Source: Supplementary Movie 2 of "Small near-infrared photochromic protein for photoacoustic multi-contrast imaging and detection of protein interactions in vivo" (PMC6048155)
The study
The authors build a fast photoacoustic tomography system, in which absorbed laser pulses produce ultrasound, and use it in living mice with two bacterial phytochrome proteins, DrBphP-PCM and RpBphP1. Light at 630 nm switches the proteins ON; 780 nm light both makes the image and switches them OFF.

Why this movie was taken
It tests both probes in vivo. An anaesthetised nude mouse was imaged 2 weeks after about 1 million human U87 glioblastoma cells expressing DrBphP-PCM were injected into the left front of the brain and as many expressing RpBphP1 into the right rear. Top: the brain, with blood (cortical vessels) in gray and probe signal in colour; white dotted line, edge of the view; red and green dotted lines, regions matching by colour the legend entries RpBphP1 and DrBphP-PCM (match inferred from the legend). Bottom: normalised photoacoustic amplitude for each probe against time, 0 to 12 s. Imaging is at 20 frames per second, 80 frames per switching cycle. Scale bar 2 mm.

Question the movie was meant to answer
How does the signal of each tumour behave over time during switching, and can the two be told apart from blood and from each other?

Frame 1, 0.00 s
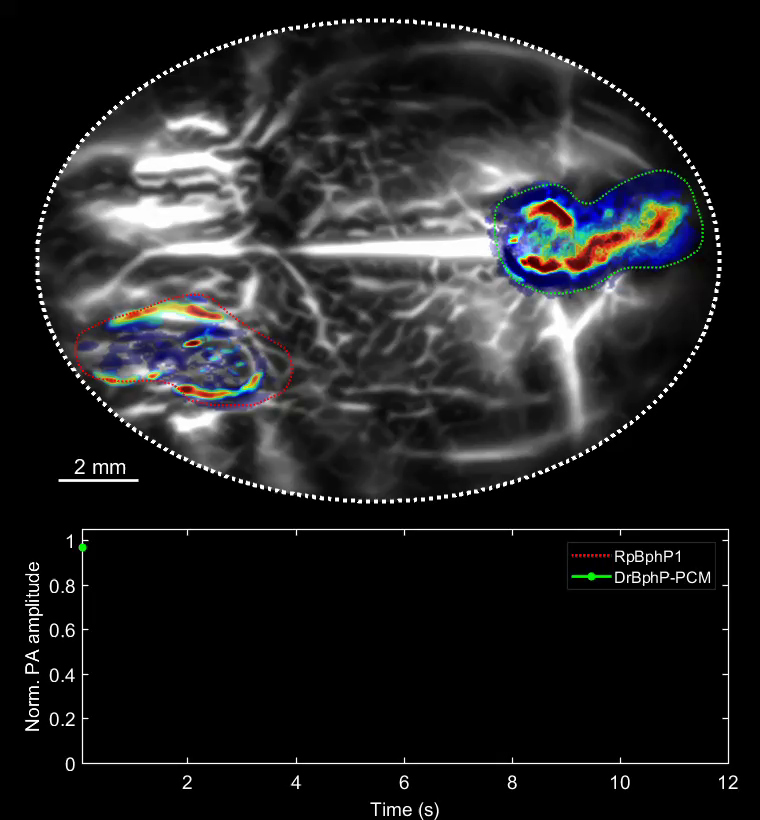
The system is a living mouse brain carrying two human glioblastoma grafts, each expressing a bacterial phytochrome. In mammalian cells these proteins bind endogenous biliverdin, which flips between two light-driven forms. The ON form (Pfr) absorbs strongly near 780 nm and so gives a strong photoacoustic signal; 630 nm light creates it from Pr. The two probes differ at rest: RpBphP1 settles in Pfr in darkness [PMC6899989], whereas DrBphP relaxes to Pr [PMC12362586], so DrBphP-PCM depends on the light to be ON. Each 780 nm pulse heats the absorbers, launching ultrasound, and also drives some Pfr back to Pr, the OFF form. Signal should therefore fall during imaging and recover after 630 nm light, while haemoglobin, which does not photoswitch, should stay steady. The test is whether the two proteins switch off at different rates; 80 frames at 20 per second gives a 4 s cycle, about three in the plot.

The tumours now appear to start near fully ON: the DrBphP-PCM trace begins at about 0.97, though no RpBphP1 point is visible yet. Signal is broad in the graft over the sinus confluence and patchy at the edges of the other, probably reflecting uneven cell density or light delivery. The midline sinus widens toward this confluence and drains into transverse sinuses there, which places that graft at the rear and the other at the front. The outlines assign DrBphP-PCM to the rear graft, the reverse of the stated injection sites, so the probe assignment remains provisional.

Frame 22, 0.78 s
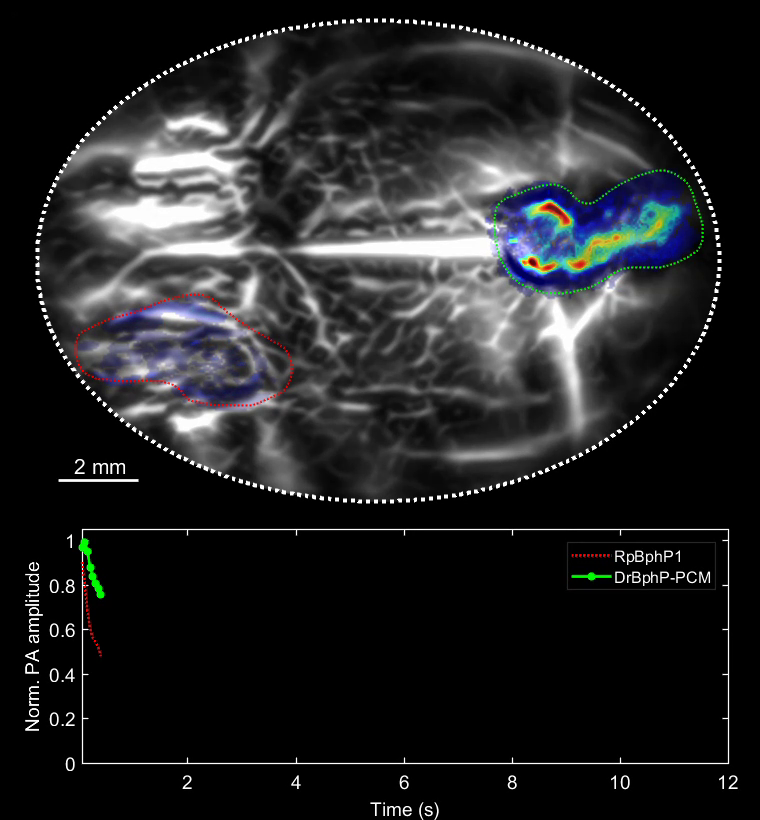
Both probes are now switching OFF, RpBphP1 much faster. Successive 780 nm pulses return Pfr to Pr, so each later pulse meets fewer strong absorbers. By the plot's own clock, only about 0.35 s has passed: RpBphP1 falls from about 0.9 to 0.48, whereas DrBphP-PCM, after a tiny initial rise within noise, falls to about 0.76. The RpBphP1 graft loses its bright edges almost completely, while the DrBphP-PCM graft dims but keeps its strongest cores in place. The graft outlined as RpBphP1 is thus also the one that fades fast, which ties each trace to its graft. Loss this fast, without change of outline, fits photoconversion rather than cell death or protein turnover.

RpBphP1 slows near 0.57 after its first few pulses, possibly because the best-lit molecules convert first. Differing light delivery to the two grafts could contribute to the gap between the probes, but photochemistry probably dominates: in tubes of the same cells in the study's companion movie, RpBphP1 halves in about 0.2 s above its floor and DrBphP-PCM in about 0.8 s, while haemoglobin shows no switching decay. The cortical vessels here look unchanged, but they may be a static background, so in this movie they do not independently prove that blood signal is steady.

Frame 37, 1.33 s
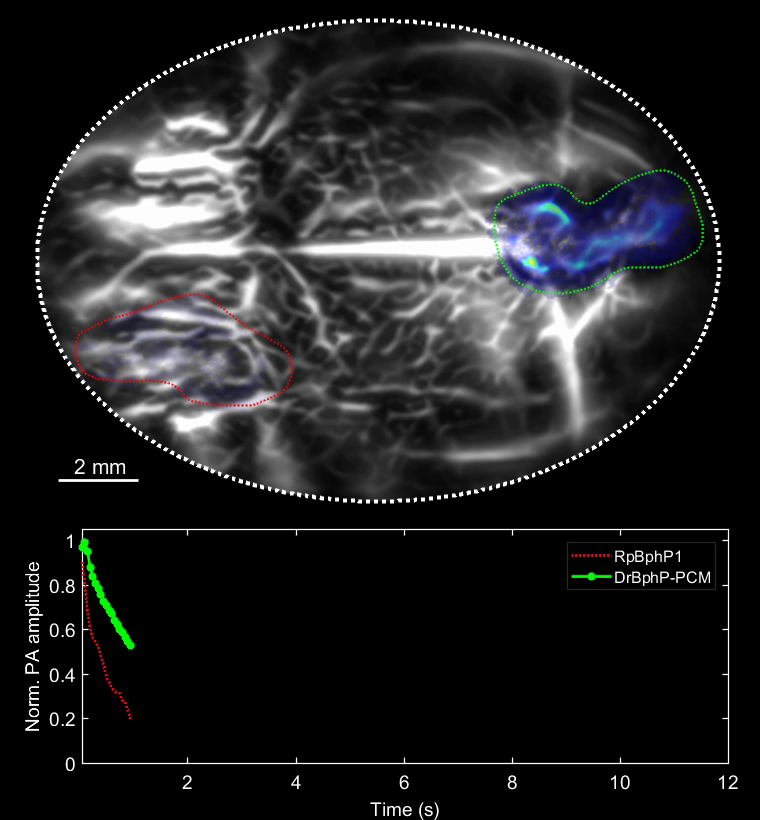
Both grafts keep switching OFF as 780 nm pulses drain the remaining Pfr. On the plot's clock, now about 0.9 s, RpBphP1 falls from 0.48 to 0.20 and DrBphP-PCM from 0.76 to 0.53. Each pulse converts a share of what is left, so fractional loss is the fairer comparison: RpBphP1 loses about 60% of its signal over this interval, DrBphP-PCM about 30%. RpBphP1 has thus halved in roughly 0.4 s, whereas DrBphP-PCM needs about 1 s. The RpBphP1 graft is now only a faint haze among the vessels.

In the DrBphP-PCM graft, the elongated band fades toward background while the arc and spot near the sinus outlast it. They began strongest, so similar fractional loss could explain this without different local kinetics. The display drops faster than the plotted amplitude, so the graft looks almost drained although about half its signal remains.

RpBphP1's continued fall means that any non-switching floor must lie at or below about 0.2. Only recovery after 630 nm light can exclude bleaching.

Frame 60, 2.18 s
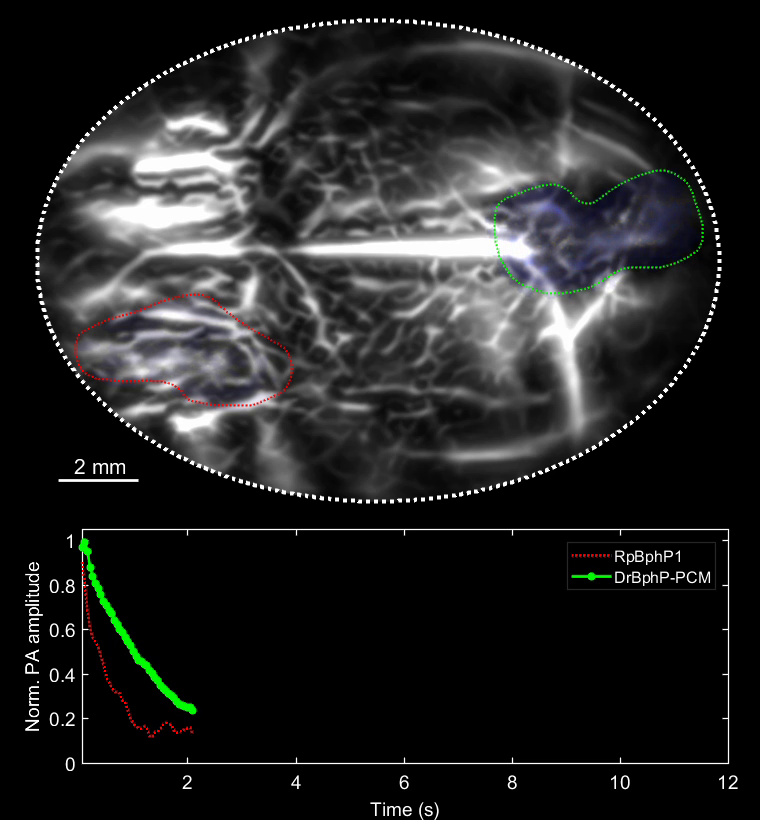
RpBphP1 has now reached its floor, while DrBphP-PCM is still switching OFF. On the plot's clock (now about 2.1 s), RpBphP1 stops falling near 1.1 s and then wavers between 0.12 and 0.18 with no trend. Further 780 nm pulses remove nothing measurable, so few convertible molecules probably remain. The residue could be noise, non-switching absorption or a small Pfr fraction that the light itself maintains.

DrBphP-PCM falls from 0.53 to 0.24, again halving in about 1 s. This near-constant fractional loss fits first-order photoconversion, with a hint of slowing in the last 0.3 s. The graft's arc and spot fade toward the level of its other tissue, consistent with similar kinetics throughout, though the faintest signal is hard to judge over the vessels.

The gap between the probes, about 0.33 at 0.9 s, has shrunk to 0.09. They are therefore told apart by how fast they decay rather than where they end. No 630 nm recovery is visible yet, so bleaching remains possible.

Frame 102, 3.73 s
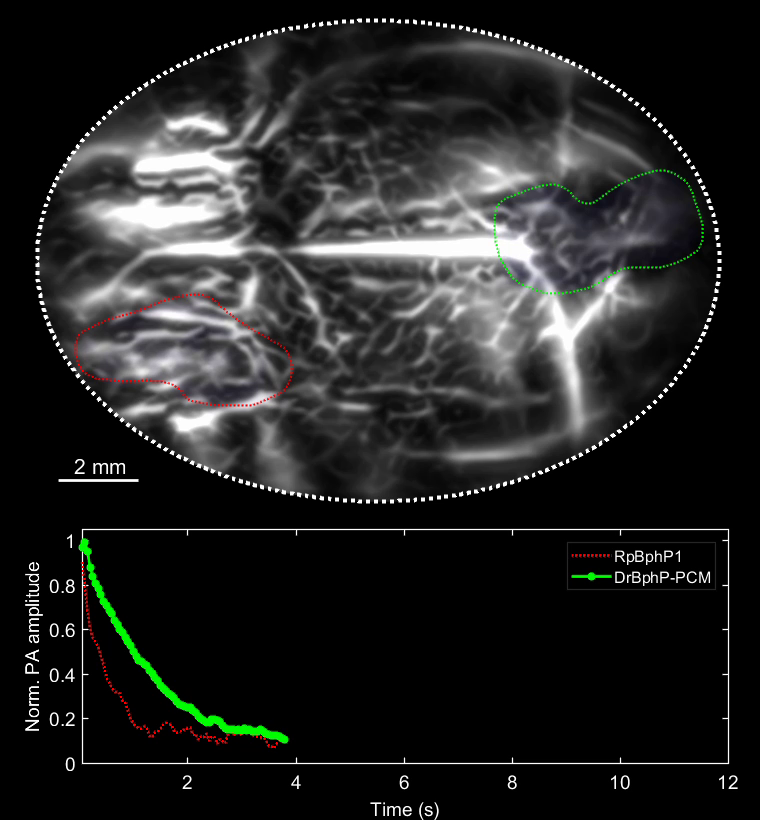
DrBphP-PCM has now nearly joined RpBphP1 at the bottom of the OFF phase, as few convertible Pfr molecules remain in either graft. On the plot's clock (now about 3.8 s), DrBphP-PCM falls from 0.24 to 0.15 by 2.7 s, holds there until about 3.3 s, then slips to about 0.11. Halving now takes more than 1.5 s instead of 1 s, so a single decay to zero no longer fits. A residual background, a light-maintained Pfr fraction or slower-converting, poorly lit cells could each explain this tail.

The arc and spot in the DrBphP-PCM graft have disappeared, leaving only a faint, even haze like that over the RpBphP1 graft.

RpBphP1 drifts down to roughly 0.08–0.14, so my earlier floor was slightly too high. With both traces within noise of each other, late frames cannot separate the probes; the earlier decay does. The 4 s cycle is almost over, and no recovery is visible yet.

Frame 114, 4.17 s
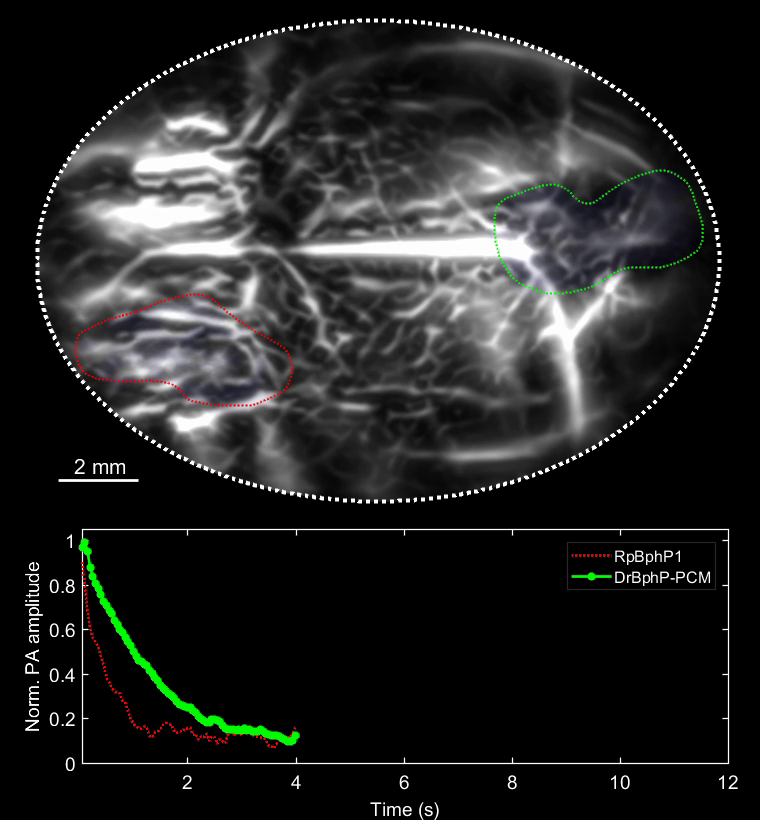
Both phytochromes have reached the end of the OFF phase, with little convertible Pfr left in either graft. By the plot's clock (now 4.0 s), DrBphP-PCM dips to about 0.10 and ends near 0.12, while RpBphP1 climbs from its low of about 0.07 to about 0.16. Both grafts keep the same faint haze, with no returning cores or edges, so the tumours have not visibly switched back ON.

The upturn is small, and RpBphP1's is only slightly larger than its earlier wavering. Because both traces rise together at the cycle boundary, it could be a first trace of 630 nm recovery, but noise is equally possible. Thermal relaxation cannot explain it: RpBphP1 does return from Pr to Pfr in darkness, but with a half-life of about 50 minutes [PMC6899989], and DrBphP relaxes the other way, toward Pr [PMC12362586]. Reversibility therefore remains untested.

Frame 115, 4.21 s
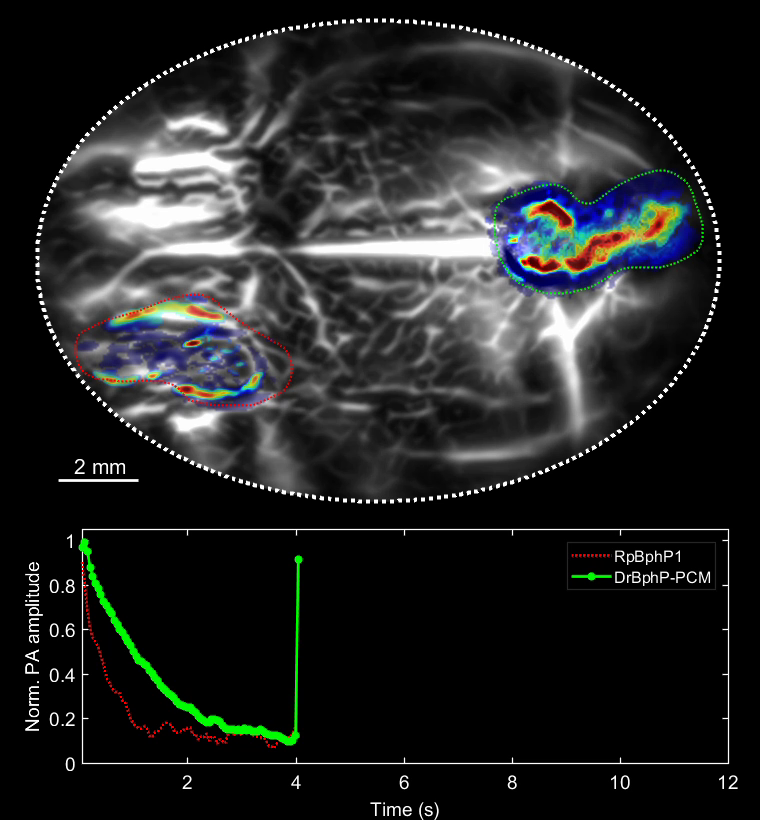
Both phytochromes have been switched back ON, so the earlier loss was largely reversible photoconversion rather than bleaching. 630 nm light, which the protocol delivers between cycles, converts Pr to Pfr and restores strong 780 nm absorption. In one imaging step, DrBphP-PCM jumps from about 0.12 to 0.92, close to its starting 0.97. New protein or fresh biliverdin could not arrive this fast. The small shortfall could be slight bleaching, incomplete ON switching or noise.

The arc, spot and elongated band return in place in the DrBphP-PCM graft, so the same cells keep a working pool of protein. The RpBphP1 graft regains its bright edges, although its new plot point cannot be made out, so its recovery cannot be quantified.

The true ON rate is also unknown, as the plot's time axis leaves no gap for the 630 nm exposure. The jump is complete within a single step, so the traces are not blurred across the boundary; the slight upturn before it was therefore probably noise.

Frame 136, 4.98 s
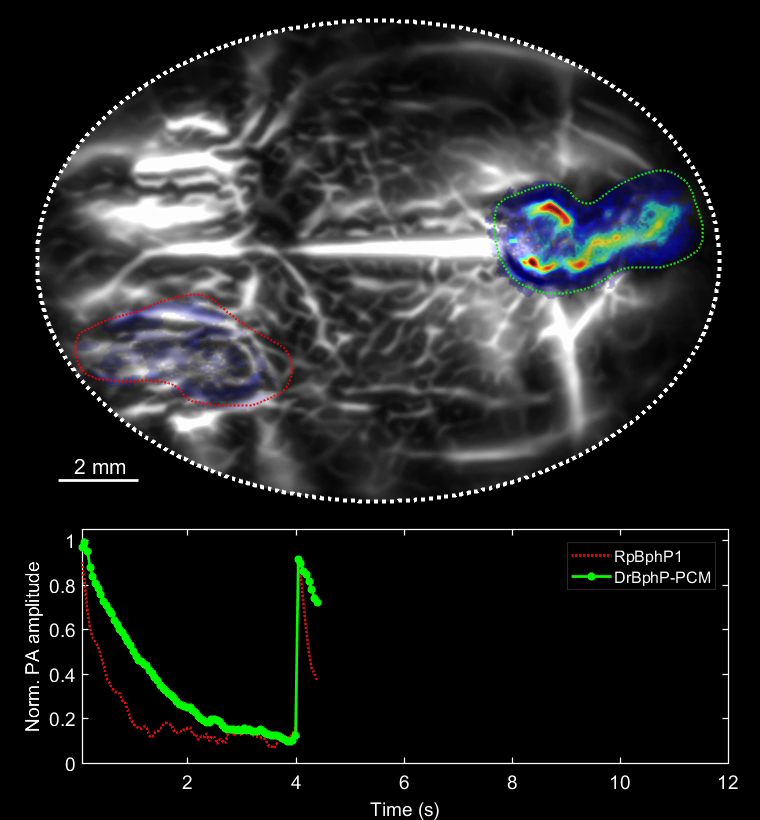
Both phytochromes are switching OFF again from their renewed Pfr pools, so the difference in speed between the probes repeats. About 0.35 s into this cycle on the plot's clock, DrBphP-PCM has fallen from 0.92 to 0.72, a 22% loss that nearly matches the first cycle. Each 780 nm pulse thus converts a similar share of its Pfr despite the slightly lower start.

RpBphP1 can now be read at about 0.84 just after the restart, so its pool did recover, largely if not fully. It then drops to about 0.38, losing more than half in 0.3 s, somewhat faster than before. DrBphP-PCM did not speed up, so a general rise in laser energy is unlikely; noise or a local light change remains possible. RpBphP1 again falls steeply for about 0.25 s and then slows, now near 0.43 rather than 0.57. A bend at nearly the same time in both cycles is hard to ascribe to noise alone, and fits well-lit molecules converting before poorly lit ones.

The RpBphP1 graft loses its bright edges to haze, while the DrBphP-PCM graft keeps its arc and spot as its band dims, as before. The repeated decay supports genuine probe kinetics, though each probe is still tested at only one site.

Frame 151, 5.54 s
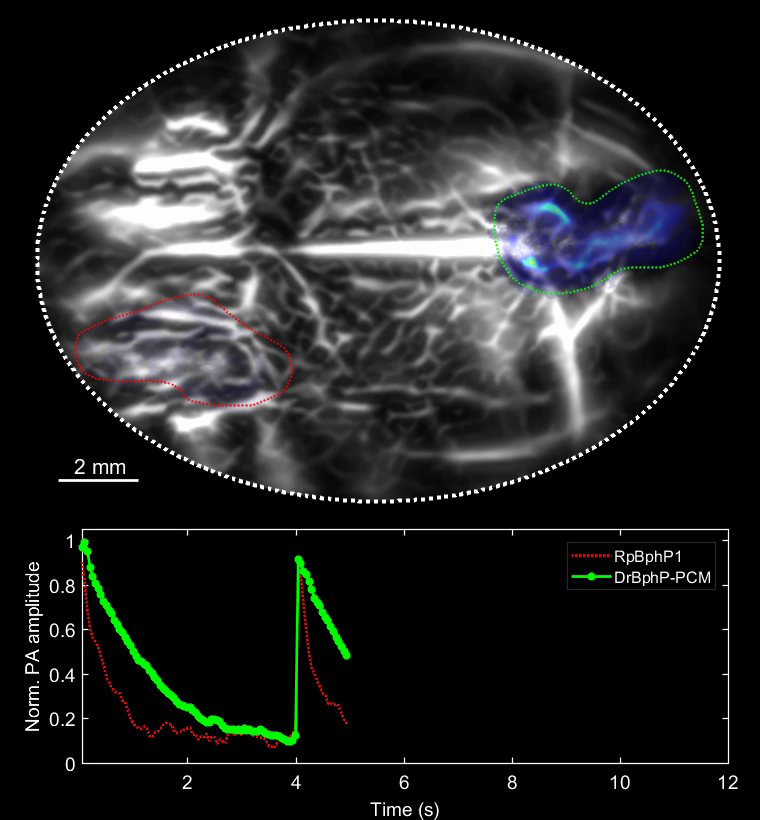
Both phytochromes continue switching OFF in the second cycle, and their kinetics closely repeat the first. On the plot's clock, now about 0.9 s after the restart, DrBphP-PCM falls from 0.72 to 0.48, a 33% loss against 30% over the same phase before, and again nears half its start by about 1 s. RpBphP1 falls from 0.38 to 0.17, losing about 55% against 60%. Its faster early drop was therefore not sustained, and was probably noise rather than a changed conversion rate. It pauses briefly near 0.27, where cycle one also showed a slight shoulder, but this is too small to assign to a second population of molecules.

The gap between probes is again about 0.3, so their separation by decay rate is repeatable. In the DrBphP-PCM graft, the band fades toward background while the initially strongest arc and spot persist, as expected if all cells lose a similar fraction of their Pfr. The RpBphP1 graft is nearly down to residual haze.

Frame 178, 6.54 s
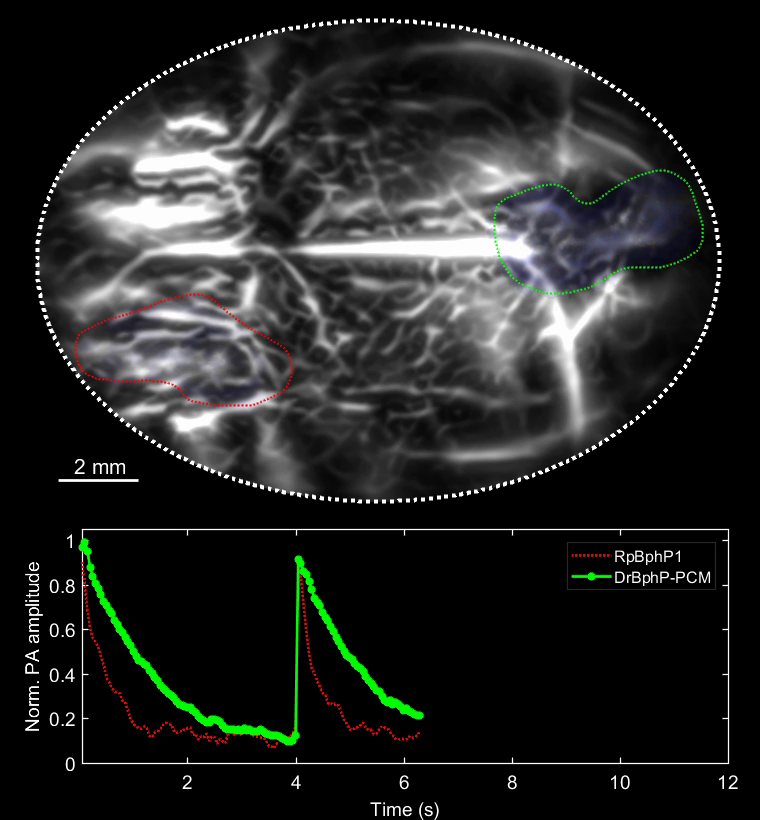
RpBphP1 has reached the bottom of its second OFF phase, while DrBphP-PCM is still converting Pfr to Pr. On the plot's clock, now about 2.25 s after the restart, RpBphP1 stops falling by about 1 s, as in cycle one, and wavers between 0.11 and 0.18. The similar floor suggests a real offset, such as non-switching absorption, light-maintained Pfr or the positive bias of noise in an amplitude measurement, rather than a chance low reading.

DrBphP-PCM falls from 0.48 to about 0.21, again halving in roughly 1 s. It slows briefly near 0.27 before falling further, too small a step to assign to a molecular change. The repeated time course suggests that one round of switching did not appreciably alter its photochemistry.

The DrBphP-PCM graft loses its arc and spot into a faint haze, leaving the underlying vessels clearer. The gap between probes has narrowed from about 0.3 to 0.08, so decay history again separates them better than late amplitude.

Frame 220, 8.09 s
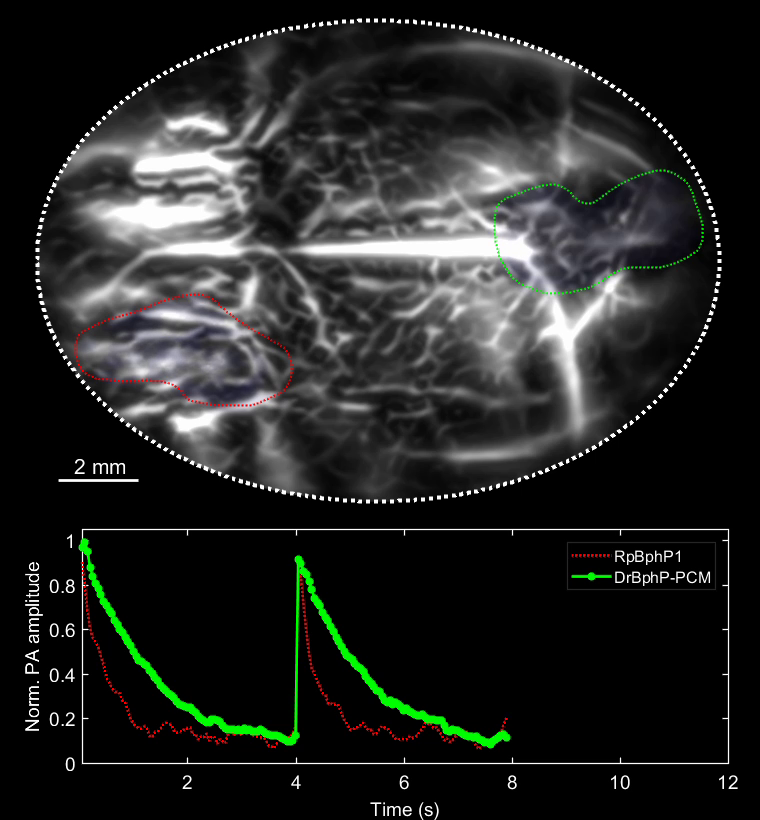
DrBphP-PCM has now completed its second OFF phase, joining RpBphP1 with little convertible Pfr left in either graft. On the plot's clock (now about 7.9 s), DrBphP-PCM falls from 0.21 to a low of about 0.09 at 7.6 s, close to its first-cycle minimum. The low end point does not creep upward, so there is no sign of Pfr accumulating between cycles. The DrBphP-PCM graft fades to an even haze, while the RpBphP1 graft barely changes.

The tail pauses near 0.20, as it did briefly near 0.19 in the first cycle, but the long hold near 0.15 seen then shrinks to a moment. That plateau was therefore probably noise. This weakens my case for slow-converting cells: one first-order decay with a small offset accounts for most of the curve.

RpBphP1 wavers between about 0.07 and 0.18, then rises to 0.20, briefly above DrBphP-PCM. A similar rise, to about 0.17, came near 6.5 s, far from any expected 630 nm exposure, so the rise near the boundary needs no switching to explain it. DrBphP-PCM rises only to about 0.13 and then dips, and neither graft has visibly switched back ON.

